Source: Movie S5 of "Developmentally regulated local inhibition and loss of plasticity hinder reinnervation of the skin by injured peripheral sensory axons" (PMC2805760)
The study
The authors use a femtosecond laser to cut peripheral axon branches of trigeminal sensory neurons, or to destroy a whole trigeminal ganglion, in live zebrafish embryos and larvae. They then image the axon endings in the skin of the head at different developmental stages.

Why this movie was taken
It looks at uninjured axons rather than cut ones. Every cell of the left trigeminal ganglion was laser ablated, which denervates that half of the head; the ganglion on the other side was left intact. The stage is probably 30 hours post-fertilization, when these axons are still arborizing; this is inferred from file order and the frames, and a companion movie shows 78 hours. Sensory neurons and their axons express a fluorescent reporter (GFP; exact line not stated), shown in white. Single panel of confocal projections, dorsal view of the head, anterior up, 14 frames. The paper describes imaging over about 12 h; no clock or scale bar is printed, and the frame interval is not given.

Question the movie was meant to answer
What do axons from the intact ganglion do after the opposite ganglion is removed, and where?

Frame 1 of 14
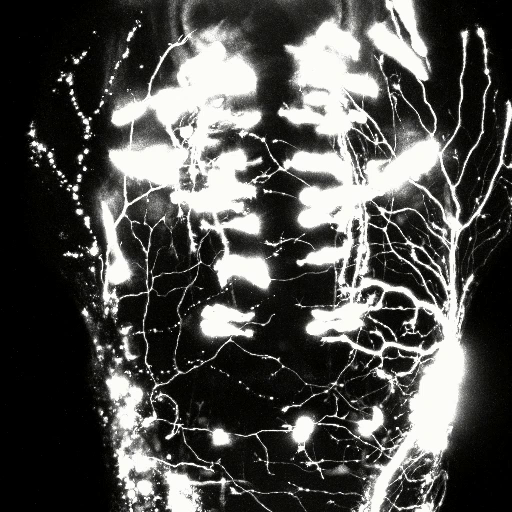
The trigeminal ganglia are paired clusters of somatosensory neurons behind the eyes. Each neuron sends a central axon into the hindbrain and a peripheral axon that branches as free endings in the head skin, where it detects touch and noxious stimuli. At about 30 hours, the probable stage here, the peripheral axons are still arborizing. Earlier zebrafish work indicates that they repel one another on contact, which helps confine most arbors to their own side. Removing one ganglion therefore tests whether the intact side's axons are held back by their neighbours or limited by their own growth capacity and by cues in the skin.

The right ganglion is an intact, densely GFP-filled mass whose smooth, continuous axons fan out across the skin. On the left, some of the ablated neurons' axons have broken into rows of beads, as in Wallerian degeneration, with debris clustered near the ganglion site. Some beaded strands near the midline are probably remnants of left axons that had crossed.

The left side is not empty, however. Continuous branches run through it, and several link to processes spanning the midline. They could be left axons still in the lag that severed axons pass through before fragmenting, or right axons that have already crossed, so continuity alone does not yet give a baseline of right-sided innervation. The bright paired clusters are probably reporter-expressing brain neurons, which obscure overlying axons.

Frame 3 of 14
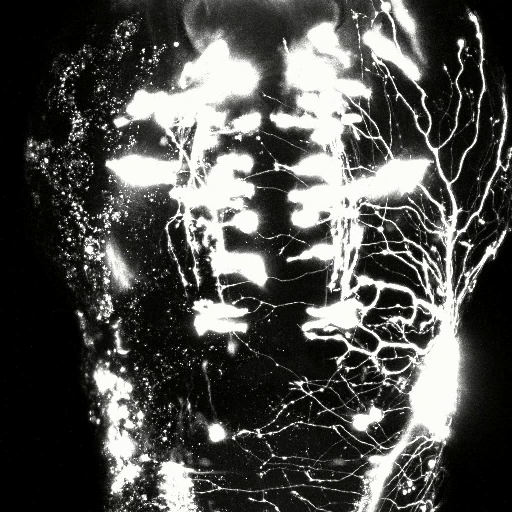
The last axons of the ablated left ganglion have now fragmented, leaving most of the left skin denervated. The continuous left branches, along with several long strands that had crossed the midline, broke into scattered puncta within one frame interval, while the right arbor stayed intact, so most of those branches belonged to left neurons. In Wallerian degeneration, severed axons stay intact for a while, then disintegrate abruptly through a self-destruction programme. The fragments then become finer; in larval zebrafish skin, keratinocytes are known to engulf nearly all such debris (PMC10110399), though nothing here marks them.

A few fibres survive. Far posteriorly, a transverse strand continuous with the right side spans the midline before and after the collapse, so some axons that did not come from the ablated neurons already reached the left side. That is the real baseline for judging new growth.

Right axons are already adding to it. Posteriorly, a branch that ended near the midline has lengthened past it, and a thinner one beside it also reaches further left. Between the last two pairs of brain clusters, a process that stopped short of the midline has crossed it and forked on the left; it leads back toward the right arbor, although the right cluster hides part of its course. Lost contact repulsion could explain these advances, but ordinary arborization at this stage could too.

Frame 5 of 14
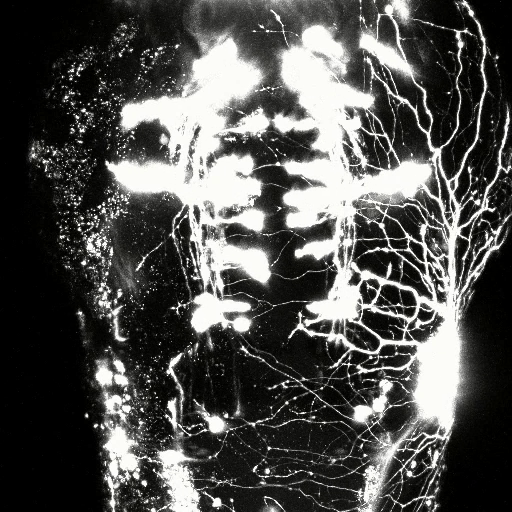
The intact right ganglion's axons keep pushing into the denervated side, now along several fronts. Posteriorly, the branch that had stopped just short of a labelled cell left of the midline has reached it, and fine processes now continue beyond it. A second axon has advanced beside the existing diagonal strand, so contact between branches does not always turn a growing tip away. In front of the brain clusters, a transverse axon has emerged from the right side, grown straight across a forward-running axon, and carried its tip just past the midline. This second crossing of fibres also argues against repulsion at every contact, unless the two lie at different depths.

A new process also grows laterally into the left skin from beside the brain clusters, and a short sprout appears at the left edge of the rearmost cluster. The sprout may continue the fibre that crossed between the clusters, and the other could be a right axon that crossed unseen over the bright neurons, but both origins are hidden. The faint strands descending from these clusters are probably brain axons extending caudally, so they should not be counted as reinnervation.

Right-side arbors are adding branches too, so general developmental growth still contributes. Far lateral left skin still holds mostly debris.

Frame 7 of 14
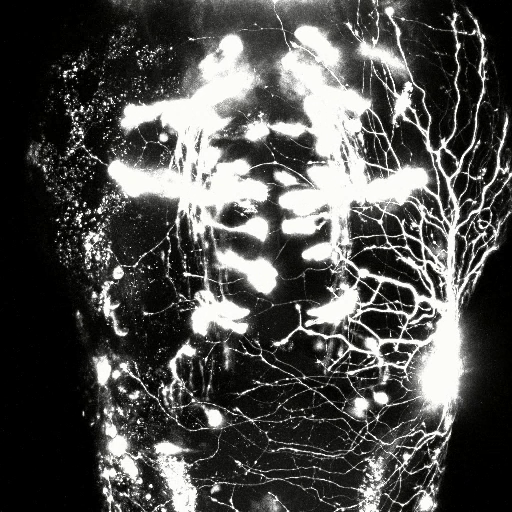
The intact right ganglion's axons have now reached the lateral left skin. Posteriorly, the axon that had just passed the labelled cell has run on almost to the ablated ganglion's site. It lengthened outward from the midline and can be followed back across it, so it is a right axon invading rather than a left one regrowing. In front of the brain, the transverse axon has also lengthened well into the left side and remains continuous with the right side.

The process of hidden origin beside the brain clusters has extended and branched at the edge of the debris field, as a peripheral sensory ending would. The sprout beside the rearmost cluster has become a long transverse branch. Farther forward, a separate fine process emerges from the tip of the lateral labelled cluster and enters the debris near the eye. Several midline-spanning fibres make a right-sided source likely for these, though only the posterior and anterior routes are clear.

Debris therefore does not bar growth. Invasion is compatible with release from contact repulsion, but the right arbor is still growing too: new branches fill its side, and a thick trunk behind the clusters has pushed close to the midline. A cue from denervated skin could also contribute, and there is no uninjured control here.

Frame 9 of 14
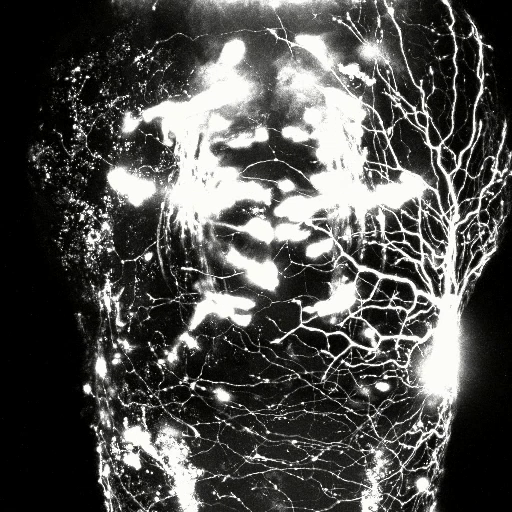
The denervated side is now being invaded by long axons and filled in at the same time. Behind the brain clusters, a second right axon has grown steadily leftward from the midline into a branching node beside the labelled cell. Fine processes now link or cross there and around the earlier invader, making a loose mesh. Farther forward, the transverse branch beside the rearmost cluster has lengthened, and its tips are forked. In front of the brain, the right axon has advanced steadily into the anterior debris field.

A different source has joined. Fibres that were visible only at the hind edge of the left flank have extended forward along the lateral margin, past the ablated ganglion's site and on toward the eye. They arrive from behind the field rather than across the midline, so they probably belong to other sensory neurons farther back, perhaps another cranial ganglion or the anterior trunk, although their cell bodies are out of view. Not every new fibre in left skin can therefore be credited to the right ganglion.

Growth from several directions fits loss of a widespread restraint, probably contact with left axons, or a general attraction by vacant skin, better than a single guidance point. The incoming axons still cross one another, so mutual repulsion is not absolute, though a projection can merge fibres at different depths. Debris persists laterally as axons enter it, so complete clearance is not required.

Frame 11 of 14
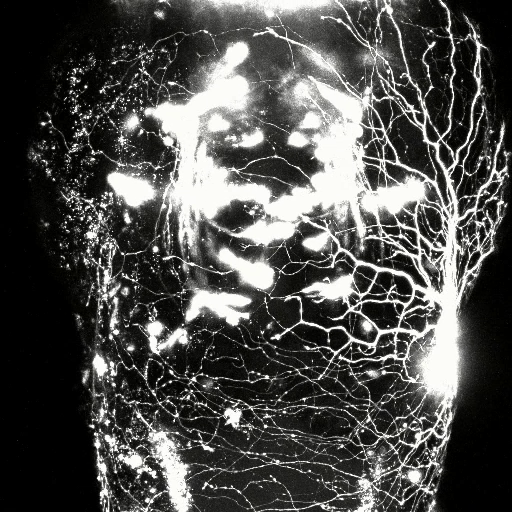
The intact right ganglion's axons are now arborizing within the left skin. The axon in front of the brain has lengthened into the anterior debris field and put out side branches. Near the left eye, the process that emerges between the two lateral labelled clusters has advanced through debris to a far lateral tip; it is distinct from the process of hidden origin farther back, which still branches beside the debris. Behind the brain clusters, a new branch from the posterior node grows forward, then bends back toward the midline, so growth is filling local gaps as well as heading left. The mesh there is denser and reaches closer to the ablated ganglion's site. The fibres that entered from behind have also crept forward along the lateral margin to the level of the hidden-origin process.

Fine distal branches do most of the invading, but thick right axons are not all static. One in front of the brain has carried its blunt tip past the midline, while a thick trunk behind the clusters holds its place. Calibre alone therefore does not decide which axons can still extend.

The labelled landmark cell has dimmed, leaving a faint round body close to its former place, and a star-shaped bright body has appeared nearer the midline. The two may be different cells. Other bright bodies also appear and disappear amid the left debris; some may be phagocytes carrying engulfed GFP, though no cell marker confirms this.

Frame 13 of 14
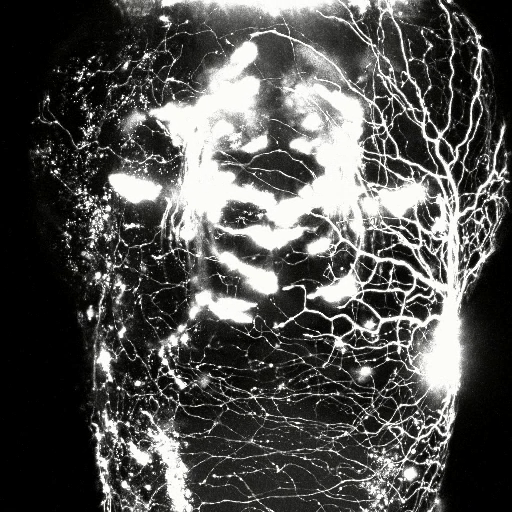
Axons continue to elaborate their endings within the left skin, with fine local branching now outweighing long advances. The far lateral ending beside the left eye region has crept outward, and its small fork has become a spray of several twigs. Farther forward, more short side branches thread through the anterior debris field, and fine branches have multiplied in the gaps lateral to the brain clusters. Most of these branches cannot be traced to their parent. A right-sided origin is likely near the midline and in front of the brain, but along the lateral margin some may arise from the fibres that entered from behind.

Growth is not uniformly additive: thin branches near the midline have shortened or faded while neighbouring thick trunks nearly hold their positions. Exploratory twigs are probably being withdrawn as others extend, although a shift in imaging depth could also hide them.

The star-shaped body behind the brain clusters disappeared within one interval, and another bright body appeared briefly among the right axons. This fits motile cells, possibly phagocytes, patrolling both sides, but their identity remains unproven.

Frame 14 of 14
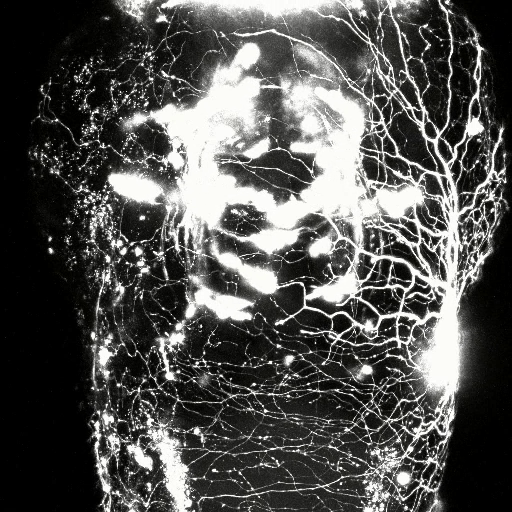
Axons end the movie still growing and remodelling in the left skin. The far lateral spray beside the left eye region has lengthened its twigs forward, and the anterior branches persist, while lateral to the brain clusters some twigs have faded and others now outline new gaps. In front of the brain, the thick right axon that had paused has advanced again on the left side of the midline, so crossing has not stopped. Persisting endings suggest lasting occupation, although nothing here shows that they detect touch.

Debris still surrounds the endings near the eye, and several rounded bright bodies have appeared just behind the lateral labelled cluster. Similar bodies now lie near the midline and on the right arbor, consistent with motile phagocytes carrying GFP, though unproven.

Overall, the midline did not act as a fixed barrier. Right axons crossed it at several levels and branched within denervated skin, while other fibres entered the lateral left skin from behind. Both fit release from contact repulsion by the lost left axons. Without an uninjured control, ordinary growth or an attractive cue from denervated skin cannot be excluded, and coverage remains sparser than on the right.

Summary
Trigeminal sensory neurons spread free endings through the head skin, and repulsion between endings is known from earlier work to help divide that skin. The frame interval is unknown; if the 14 frames span about 12 hours, each step is roughly 0.9 hours.

In frame 1, some axons of the ablated left ganglion were already beaded while others were continuous. By frame 2 (about 1 hour later) nearly all had fragmented, as in Wallerian degeneration, although a posterior strand continuous with the right side already spanned the midline and survived. Right axons crossed further by frames 2 to 3, behind and between the rear brain clusters, and in front of the brain by frame 5 (about 4 hours). One had run far into left skin by frame 7 (about 5 to 6 hours). Between frames 7 and 9, a mesh formed posteriorly, and separate fibres advanced forward along the lateral left margin from behind. From frames 11 to 14 (about 9 to 12 hours), fine branching and apparent twig withdrawal dominated, though a thick anterior axon kept extending past the midline. Lateral debris lingered to the end, and axons grew through it.

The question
After the opposite ganglion is removed, axons from the intact ganglion cross the midline and arborize in the denervated skin. They enter behind the brain clusters, in front of the brain, and probably between the clusters, where bright neurons hide part of their course. Endings of probable right-sided origin reach lateral skin near the left eye. The posterior lateral margin is also occupied by fibres arriving from behind, probably from other sensory neurons.

The movie answers what and where fairly clearly: frames 2 to 9 show crossing, and frames 7 to 14 show branching. It answers why only partly. Between frames 3 and 14, traced fibre length just behind the brain clusters rose roughly fourfold on the left and 1.8-fold in matching right skin, though residual debris adds to the left value. The right side was therefore still growing, and ordinary growth contributes. Invasion fits loss of contact repulsion, but attraction by denervated skin, or growth promoted by skin damage, remains possible; in older zebrafish larvae, damaging several keratinocytes promotes sensory axon regeneration (PMC3101194). Many left endings cannot be traced to a right-sided parent, and left coverage stays sparser.

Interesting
1. Thick right axons behave differently: one in front of the brain advances past the midline from frames 9 to 14, while a thick trunk behind the clusters, which extended from frames 5 to 7, then stalls near it. Local skin cues or neuron subtype may matter more than calibre. Moderate confidence; label single neurons and track tip position against branch age, calibre and nearby axons.

2. Longitudinal fibres along the posterior left edge appear at the hind border by about frame 5, pass the ablated ganglion's site in frames 8 to 9, and persist to frame 14. Their forward advance makes a source behind the field likely, so vacated trigeminal territory may be open to other sensory neurons too. Moderate confidence for the direction, low for the source; photoconvert the right ganglion before ablation, or ablate candidate sources too.

3. Fine debris persists near the left eye throughout, while rounded or star-shaped bright bodies come and go. In larval zebrafish skin, keratinocytes clear nearly all axon debris (PMC10110399), so the motile bodies may be minor scavengers or may carry remains of the ablated cell bodies. Their identity is a guess. Image macrophage and keratinocyte reporters, then deplete macrophages and measure clearance and invasion.

